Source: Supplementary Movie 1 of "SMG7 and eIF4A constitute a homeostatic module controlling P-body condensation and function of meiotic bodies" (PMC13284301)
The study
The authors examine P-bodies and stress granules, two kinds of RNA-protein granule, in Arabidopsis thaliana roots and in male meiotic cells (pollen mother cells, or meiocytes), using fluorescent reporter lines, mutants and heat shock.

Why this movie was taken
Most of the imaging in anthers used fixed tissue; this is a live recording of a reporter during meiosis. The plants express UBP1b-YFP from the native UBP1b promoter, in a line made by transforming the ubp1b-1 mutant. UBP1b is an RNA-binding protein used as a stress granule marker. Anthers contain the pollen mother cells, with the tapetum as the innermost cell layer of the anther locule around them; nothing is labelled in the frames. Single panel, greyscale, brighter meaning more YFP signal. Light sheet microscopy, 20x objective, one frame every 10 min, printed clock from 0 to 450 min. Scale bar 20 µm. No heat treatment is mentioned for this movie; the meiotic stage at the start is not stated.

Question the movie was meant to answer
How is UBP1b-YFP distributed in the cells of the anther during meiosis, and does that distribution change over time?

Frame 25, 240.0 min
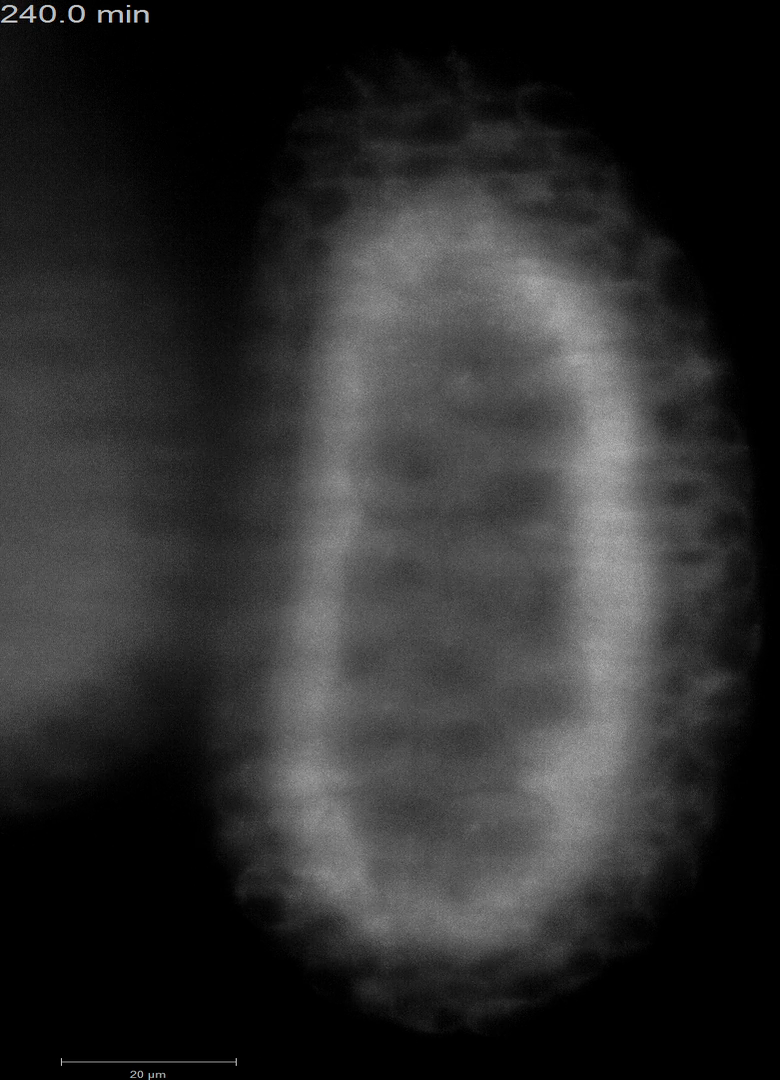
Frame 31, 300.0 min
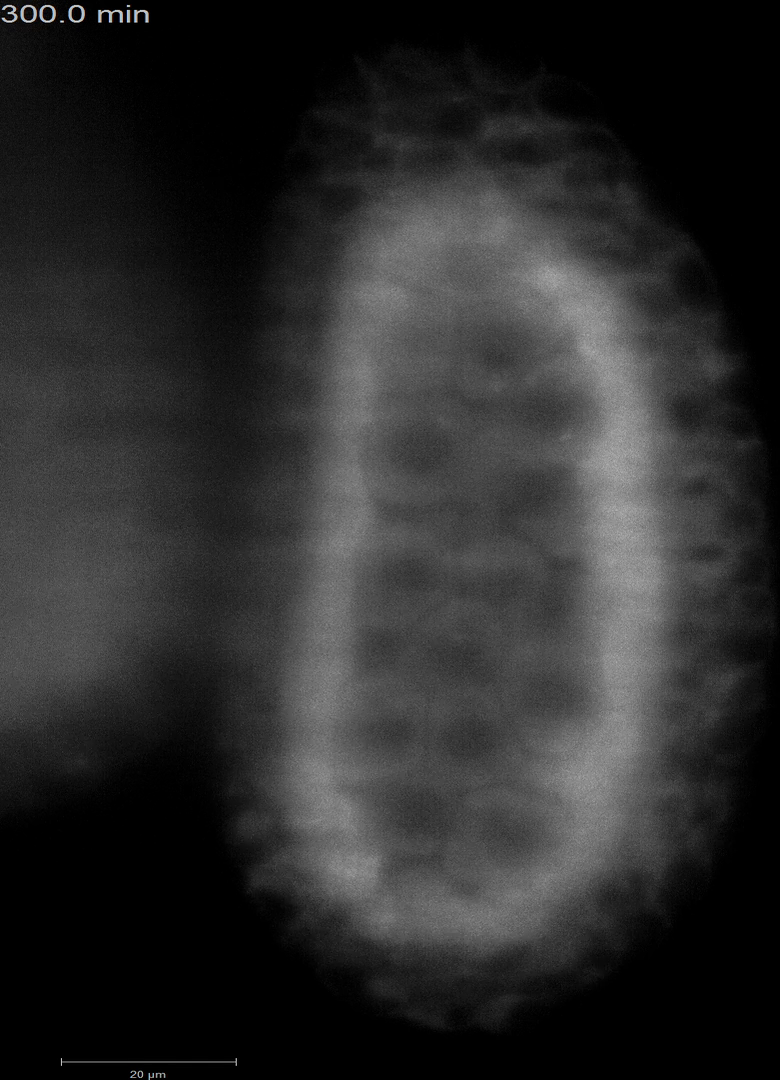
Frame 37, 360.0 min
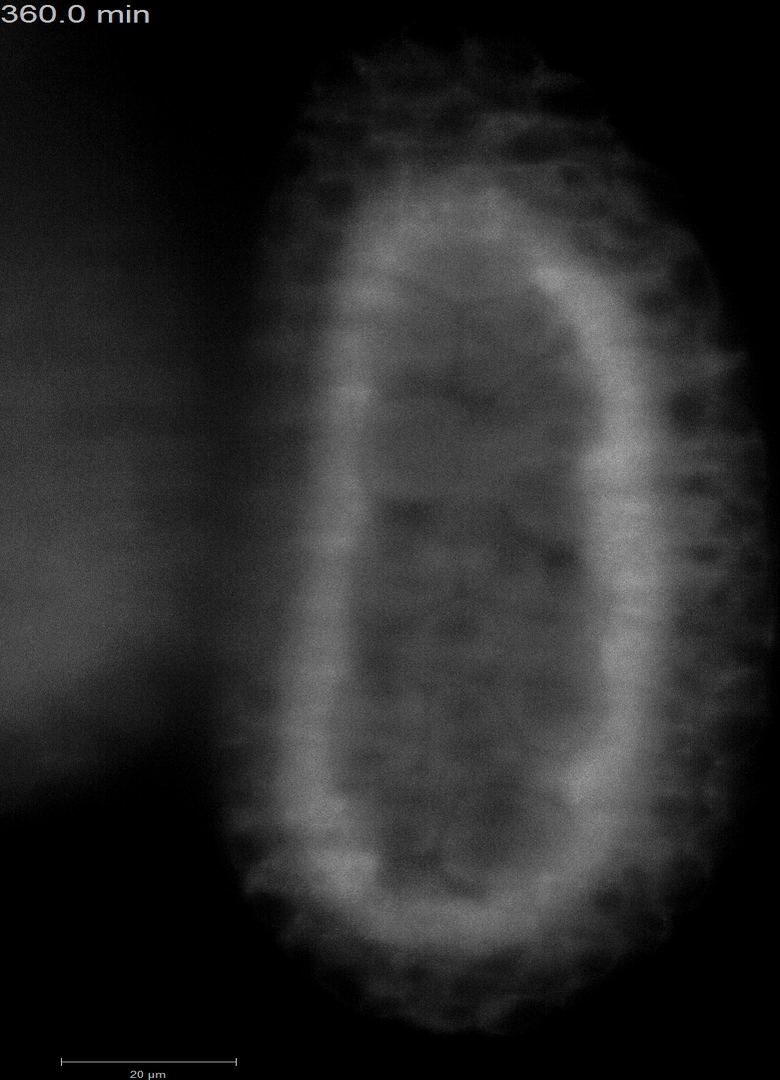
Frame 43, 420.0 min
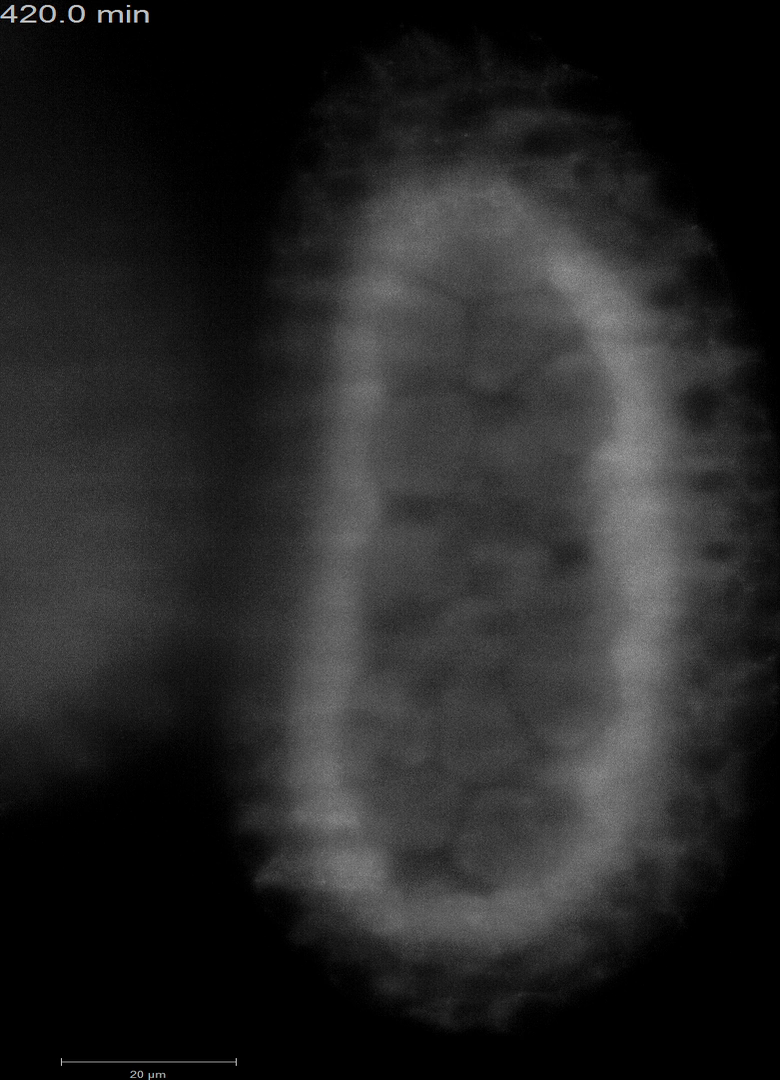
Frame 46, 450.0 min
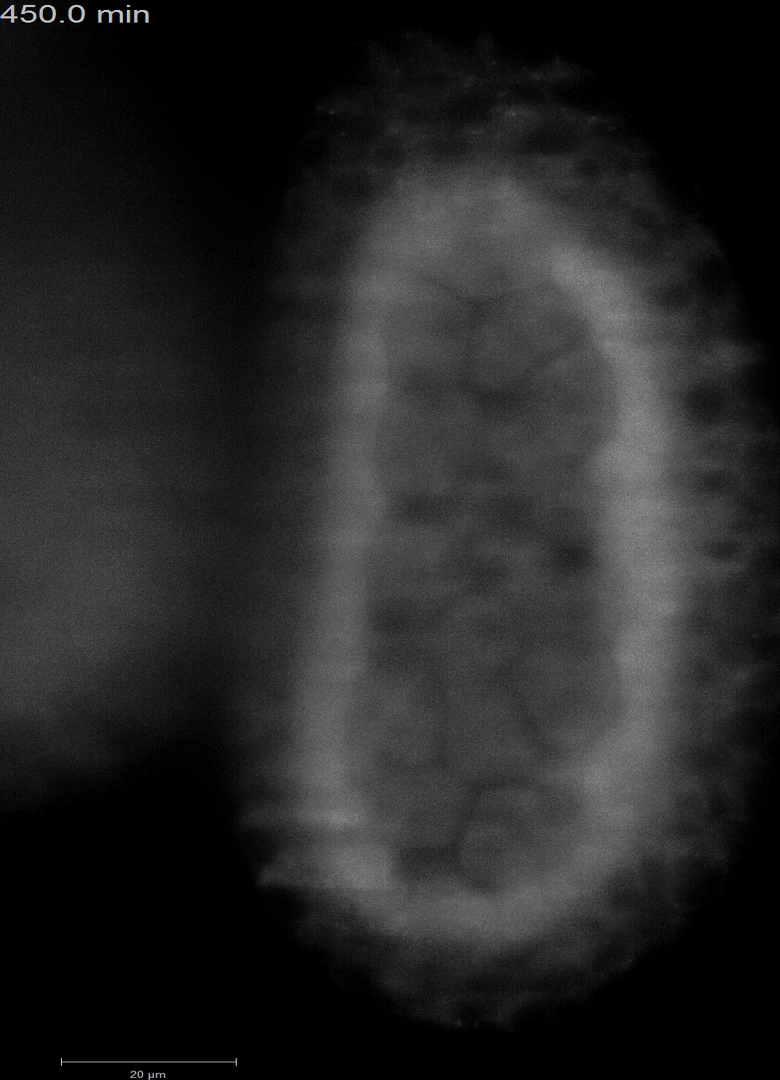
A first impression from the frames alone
UBP1b-poor centres fill almost together, base slightly before tip, marking probable prophase I exit. Seen: about a dozen dark rounded centres present at 300-310 min fill within about 20 min. The base and middle have filled by 320 min; three tip-ward cells still have dark centres then and fill by 330 min. Tapetum and wall change little, which argues against a plane shift. Known: cytoplasmic and nuclear pools mix at nuclear envelope breakdown, and chromosome imaging found segregation starting slightly later at the anther tip (PMC7012603). Inference: a diffuse RNA-binding protein works as a readout of envelope breakdown, and the locule shares a timing cue that is not perfectly simultaneous.

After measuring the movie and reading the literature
Dark meiotic nuclei fill nearly together, in order
In one live Arabidopsis anther lobe, the dark centres of twelve pollen mother cells filled with a fluorescent RNA-binding protein within two successive 10-minute intervals, the three cells nearest one end last, as expected if their nuclear envelopes open almost together at the end of meiotic prophase I.

What could not be tested comes first. There is one locule in one movie, one plane, a frame every 10 min, and no marker for envelope, chromatin or spindle. Envelope breakdown is therefore inferred, and any shared timing cue is untested. 

The observation holds. Twelve meiocytes with dark centres were followed on registered frames. Nine of twelve had their main rise between 310 and 320 min and three between 320 and 330 min; those three lie nearest the top of the image. Rises exceed the largest seen at 297 random lumen sites. A measure tolerant of movement kept this timing in 11 of 12 cells; B4 failed and R was weak. 

A test that needs no choice of cells agrees. Fine texture in the lower lumen changes abruptly at frames 32->33 (correlation 0.28), and in the upper lumen one frame later (0.28). Tapetum beside each region shows no matching change. This argues against a focus shift, although cells do round up and the lumen widens slightly at the same time. 

The dark centres are very probably nuclei: in the paper's fixed wild-type meiocytes, dark UBP1b-YFP areas coincide with DAPI nuclei (Supplementary Fig. 9j), though the contrast is weak in Supplementary Fig. 7b. With open division known in plants and breakdown known to be rapid, envelope breakdown at the end of prophase I is the best reading, at about 0.9. 

Centres later darken and refill. Nine of twelve refill 90-97 min after the first filling, close to the 84 min expected from published spindle timing. Three of twelve give 65-75 min, M3 hardly darkens, and paired dark zones appeared in only 1 of 12 cells, so reading this as meiosis II entry is about 0.65. The last to refill are four cells nearest the top, including the original three; regional texture shows the same one-frame delay. Whether single cells keep their own lag is not supported (rho 0.31, p 0.41). 

The paper uses the movie to show foci and, in the text and panels I examined, does not time nuclear filling. The nearest paper, PMC7012603, already reports tip cells about 4 min late at chromosome segregation. Here the end is unmarked and the delay is only bounded as under 20 min. What is left as new is modest: nuclear filling as an unplanned readout, and a positional order seen twice in one locule.

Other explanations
1. Focal shift or tilt (about 3%). For: sample drifts and lumen widens. Against: tapetum correlation flat beside each region while lumen falls to 0.28 in different frames. Limit: I could not measure how far in z the tapetum texture would have to move to show it. 
2. Cells rounding or moving so that nuclei leave the section (about 5%). For: gaps open and cells change shape at the same frames. Against: 12 of 12 would have to leave within two intervals. 
3. Import of UBP1b through an intact envelope (about 5%). Not excluded without a marker; speed and the prophase-exit look argue against. 
4. Second dark phase is an organelle-rich zone, not nuclei (about 30%). For: single, sometimes elongated dark zones, two zones in 1 of 12 cells. Against: established knowledge that the organelle band persists into meiosis II, whereas these fill by 420 min. 
5. Bleaching or display scaling: rejected; mean falls slowly throughout, steps are confined to meiocytes.

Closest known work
Nearest: PMC7012603 (opened). Same: light-sheet imaging of one locule, high synchrony, tip cells about 4 min behind base cells at onset of chromosome segregation. Differs: histone reporter, 30 s sampling, known orientation. Left as new: the same kind of small delay at nuclear filling, read from UBP1b-YFP, and a similarly ordered second event; I found no second-division order in the passages read. 
PMC8509889 (opened): spindle timing from envelope breakdown, 46 and 38 min; no locule order in the passages read. 
PMC6559805 (opened): live meiosis landmarks, rapid envelope breakdown, late-meiosis asynchrony noted. 
PMC6527396 (opened): review, open division in plants. 
PMC13284301 (source, opened): foci only.

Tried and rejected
Automatic minima picked gaps between cells and missed three lower nuclei; the twelve cells were then fixed by eye. Individual lag memory: not supported (rho 0.31, p 0.41), so dropped from the claim. Order of redarkening: rho -0.55, p 0.067, not claimed. Count of paired daughter nuclei: 1 of 12, once, against the second reading. Motion-tolerant timing: 11 of 12 first-step intervals kept, B4 lost. Dropping the four weak cells leaves second-filling order (n 8, rho -0.92). Whole-locule tapetum test replaced by one by region. My earlier statement that fixed UBP1b nuclei are not dark is withdrawn: Supplementary Fig. 9j shows dark ones.

